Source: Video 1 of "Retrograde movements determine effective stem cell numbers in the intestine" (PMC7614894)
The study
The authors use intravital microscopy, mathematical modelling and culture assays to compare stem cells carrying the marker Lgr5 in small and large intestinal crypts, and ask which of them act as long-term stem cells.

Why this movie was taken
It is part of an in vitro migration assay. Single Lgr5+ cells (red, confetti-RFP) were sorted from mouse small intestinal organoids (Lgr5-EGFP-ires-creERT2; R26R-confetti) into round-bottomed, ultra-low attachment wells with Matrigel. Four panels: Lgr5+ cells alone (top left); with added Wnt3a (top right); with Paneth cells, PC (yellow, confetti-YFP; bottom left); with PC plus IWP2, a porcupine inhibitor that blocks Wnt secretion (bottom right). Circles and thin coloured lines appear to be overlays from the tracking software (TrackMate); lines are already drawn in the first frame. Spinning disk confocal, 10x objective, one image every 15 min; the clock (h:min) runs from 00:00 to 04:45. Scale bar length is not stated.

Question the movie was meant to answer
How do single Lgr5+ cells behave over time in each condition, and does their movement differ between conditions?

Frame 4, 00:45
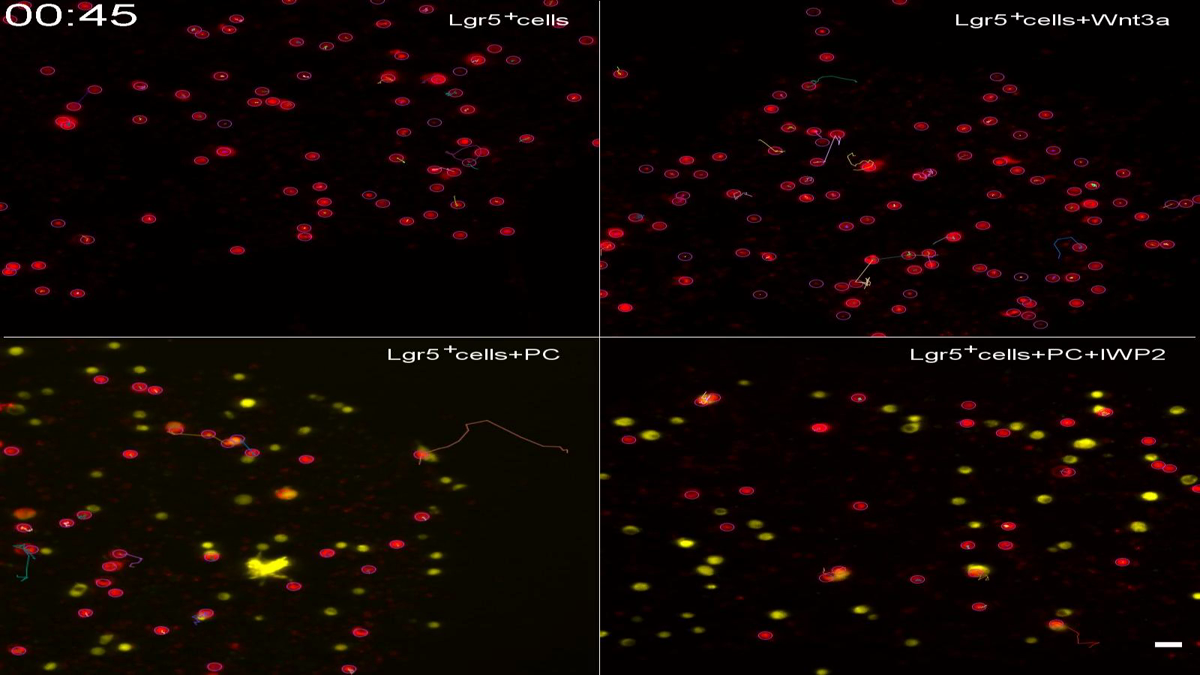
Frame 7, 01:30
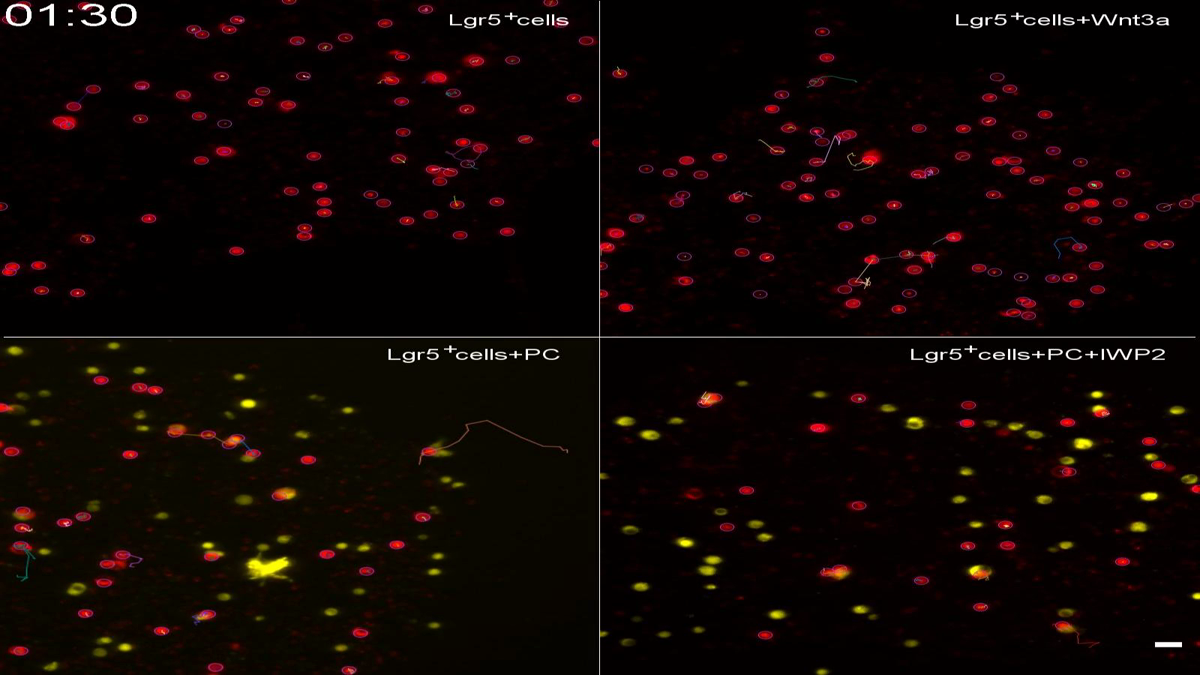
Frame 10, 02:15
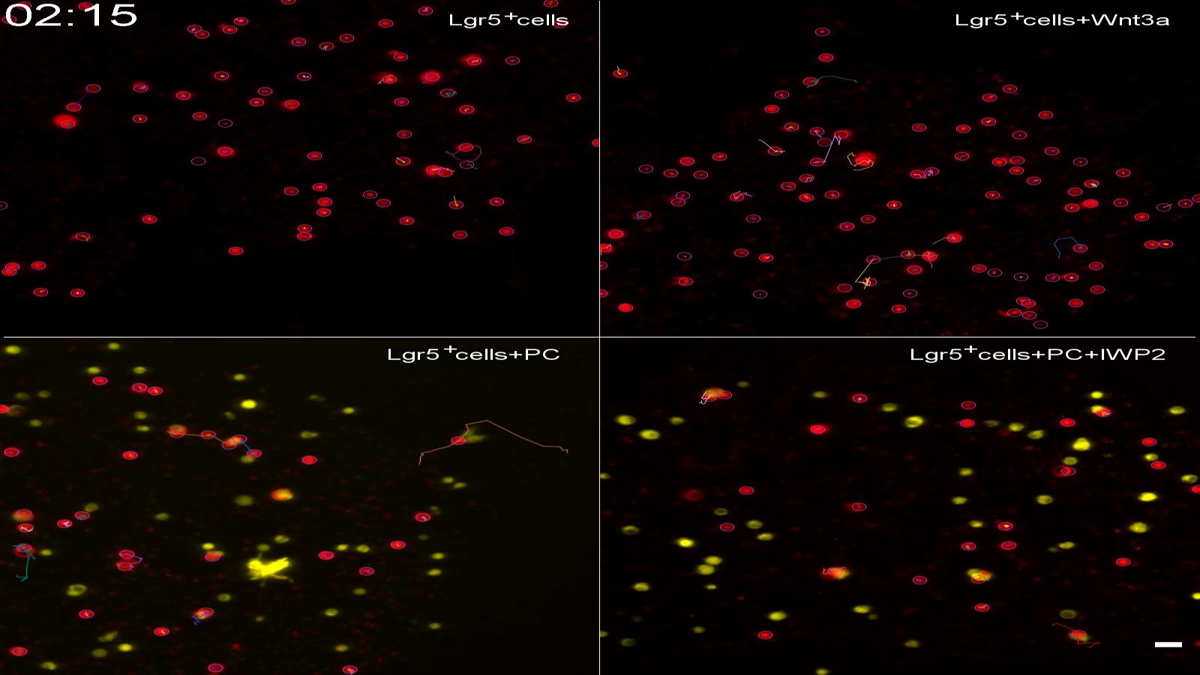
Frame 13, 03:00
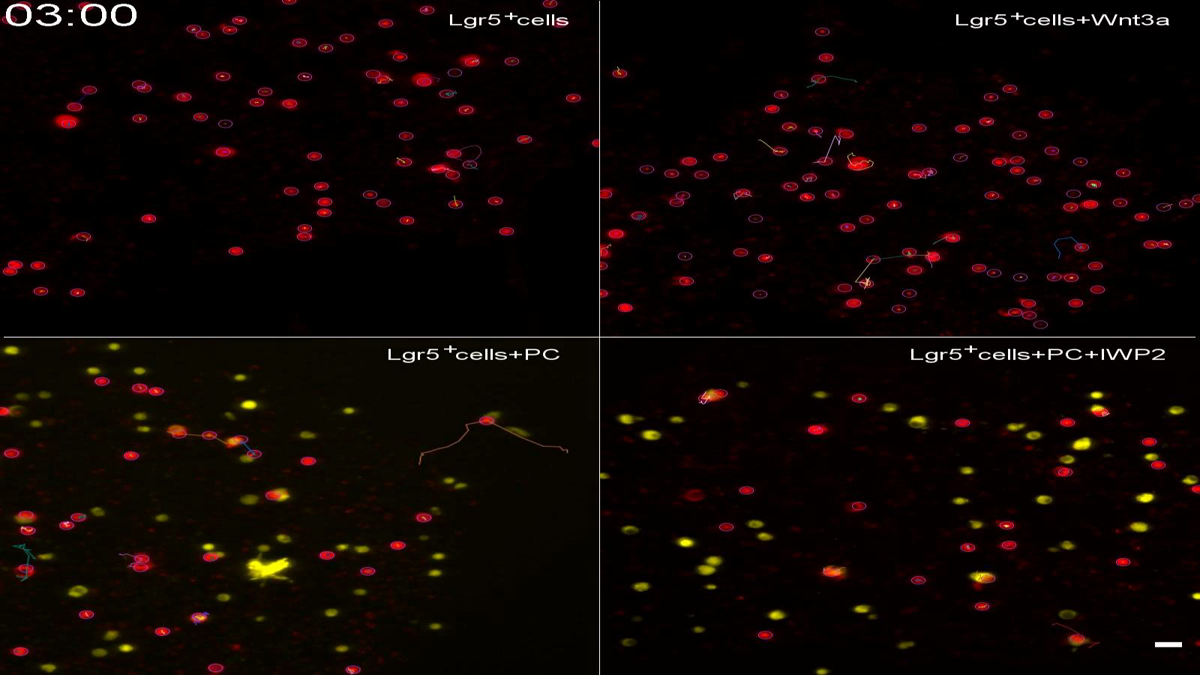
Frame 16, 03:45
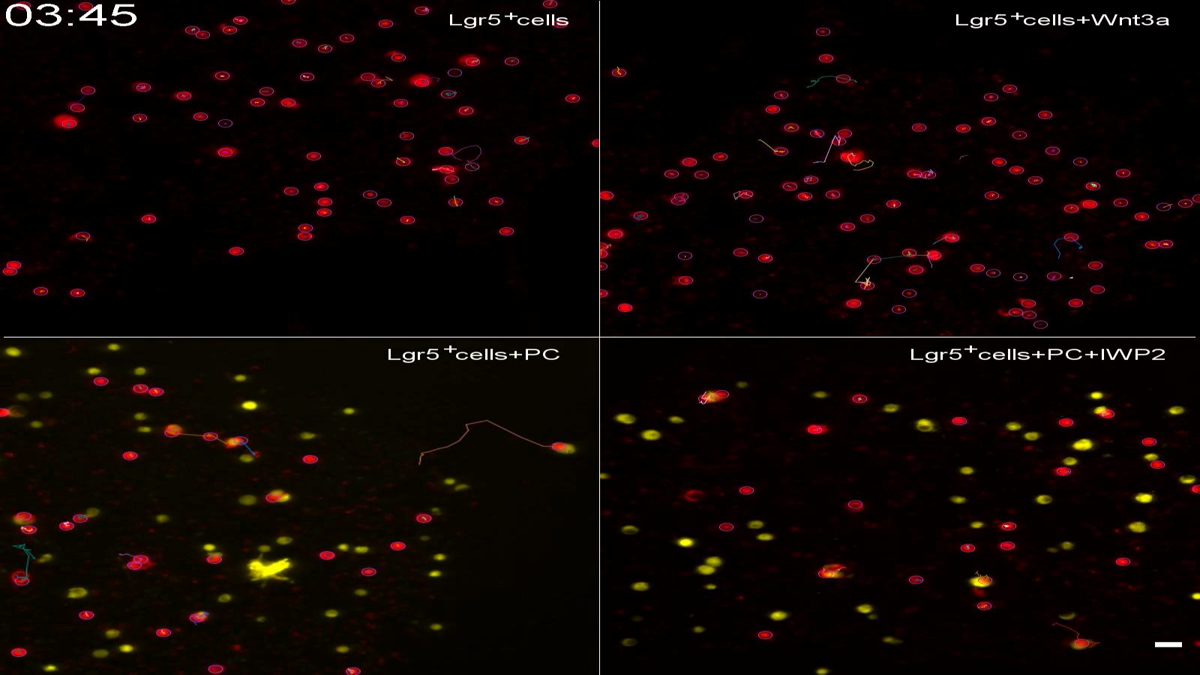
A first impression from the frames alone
Stem cell follows a YFP partner that splits into two lobes, then compacts as the stem cell jumps forward. Seen: YFP signal lies mostly ahead of the moving stem cell, separates into near and far lobes around 02:30-02:45, and becomes one compact signal at 03:15 as the stem cell makes its largest step, arriving near the former forward lobe. Inference: a partner could extend, grip the matrix, contract and haul the stem cell along. Paneth cells are usually thought of as compact, sessile secretory cells, so the partner is either behaving unusually or is a different YFP cell. Two YFP cells drawing together fit equally well.

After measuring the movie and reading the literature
Stem cell travels behind stretching yellow cells
In one well, the farthest-moving gut stem cell travels with yellow (Paneth-sorted) signal mostly ahead of it; that signal, probably two cells, spreads apart and then packs together as the stem cell catches up, but this single event cannot show whether the yellow cells pull it.

This is one event in one movie, and the film holds no test of pulling. What can be checked is the sequence, and it is there.

The farthest-moving stem cell in the Paneth-cell well has yellow signal touching it from the first frame. While it travels, that signal is mostly ahead: its direction matches the next step (cosine above 0.8) in frames 6-10 and 12-16, but not at frame 11 or in much of the slow start and end. Two prongs are visible early. They separate fully at 02:45 and 03:00, about 30 µm apart, and are compact at 03:15, when the stem cell makes its largest step, 34 µm, ending 7 µm from the former front part. Distances assume a 20 µm scale bar. The correction to the first reader is that at 02:30 the signal is still joined.

Each separated part has the size and roughly the brightness of one ordinary yellow cell in that well, and the total is about the same before and after. No link is resolved. The front part keeps going while the rear part and stem cell catch up. I infer two yellow cells, at 70%, regrouping with a stem cell. Against this, larger and brighter yellow objects are common in the IWP2 panel, though scaling may differ, and the packed object fits a single blob almost as well as two. A single stretching cell stays possible at 25%.

Who drives the movement is open. Some red cells without yellow contact move in control (3 of 47 beyond 15 µm) and Wnt3a (10 of 62), so the stem cell may move itself. Neighbouring yellow cells stay put, which argues against flow. Of four other red-yellow contact objects, none shows yellow leading consistently, and contact does not clearly predict movement. Three free yellow objects of 34 in IWP2 also moved more than 10 µm. Movie 2 has no yellow cells.

The assay's figures, Fig. 3 and Extended Data Fig. 7, plot only Lgr5+ cells, and the passages read attribute the Paneth effect to secreted Wnt. The nearest opened paper shows Lgr5+ and Paneth cells rearranging in injured crypts; another shows stronger Paneth adhesion to laminin. What is left as new is one mixed cluster with Paneth-sorted signal in front: a new case of leader-follower-like movement, with leadership unproved. Its practical point is narrow: the longest track in this well belongs to a cluster, not an isolated cell. Membrane dye, fast 3D imaging, ablation of the front cell and lysozyme staining would settle it.

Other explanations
Cell number: a single YFP cell extends, grips, contracts and hauls (25%). For: signal ahead, total roughly conserved, elongation then rounding, compact object fits one blob. Against: double-sized signal for this well, no resolved bridge, front lobe advances 14 µm while the rear advances 42 µm.

Drive (separate question; about 100% in total):
a) Front YFP cell or cells tow the stem cell by adhesion or an unseen tether (25%). For: YFP mostly ahead; red ends where the front lobe had been. Against: no tether seen; other pairs do not repeat it.
b) Stem cell moves by itself, following or pushing YFP cells (35%). For: net >15 µm in 3/47 control and 10/62 Wnt3a full tracks without YFP (automatic links may include errors, some with 32-34 µm single steps). Against: none reaches 110 µm.
c) All cells crawl jointly with no single driver (35%).
d) Bulk flow or matrix movement at the population edge (5%). Against: adjacent YFP cells stay put.

Identity: YFP cells may not be mature Paneth cells (CD24-high sort); cannot tell. Organoid origin argues against immune or stromal cells.
Track swap: unlikely; one RFP cell found in the area in 20 of 20 frames.

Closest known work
Nearest opened paper: PMC6054609 (passages): after laser ablation in mouse crypts, resident Lgr5+ and Paneth cells rearrange within 2 h. Same cell types moving; differs in intact, injured epithelium and no Paneth-led pair.
PMC7614894 (source, passages): same assay; Paneth/Wnt-dependent stem-cell motility, not YFP-led clusters.
PMC4922642 (passages): Paneth cells are stiffer and adhere more to laminin; grip plausible, migration not shown.
PMC12457840 (passages): Paneth and stem cell sorting and co-culture; no motility in the passages read.
PMC4204899 (abstract only): afadin loss mislocalises and deforms Paneth cells.
PMC6764804, PMC6110746, PMC5664975 (abstracts only): leader-follower epithelial migration, the general kind.
What is left as new: one mixed cluster of sorted cells in Matrigel with Paneth-sorted signal in front. Eight searches, titles and abstracts of open-access papers only, found no such report.

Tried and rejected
YFP contact as a general predictor of stem-cell movement: net >15 µm in 3/9 contact vs 2/15 non-contact full tracks (PC) and 1/8 vs 0/15 (IWP2); PC medians go the other way (4.3 vs 5.1 µm). Too few; not claimed.
YFP movement: free objects >10 µm in 0/30 (PC) and 3/34 (IWP2) full tracks; objects touching red in 2/9 and 2/8. So contact is not required in IWP2, and mask merging confounds it.
YFP leading as a rule: rejected, 4 other contact objects.
Packed object measurably two-part: not supported by the fit.
Red protrusion towards the front lobe at f12: not resolved from the overlay line.
First ring detection failed, replaced by the red-minus-green tracker; it stays a single-centroid measure. Attempt to calibrate scale from the 10 µm tracking circles gave only two rings and was not used.

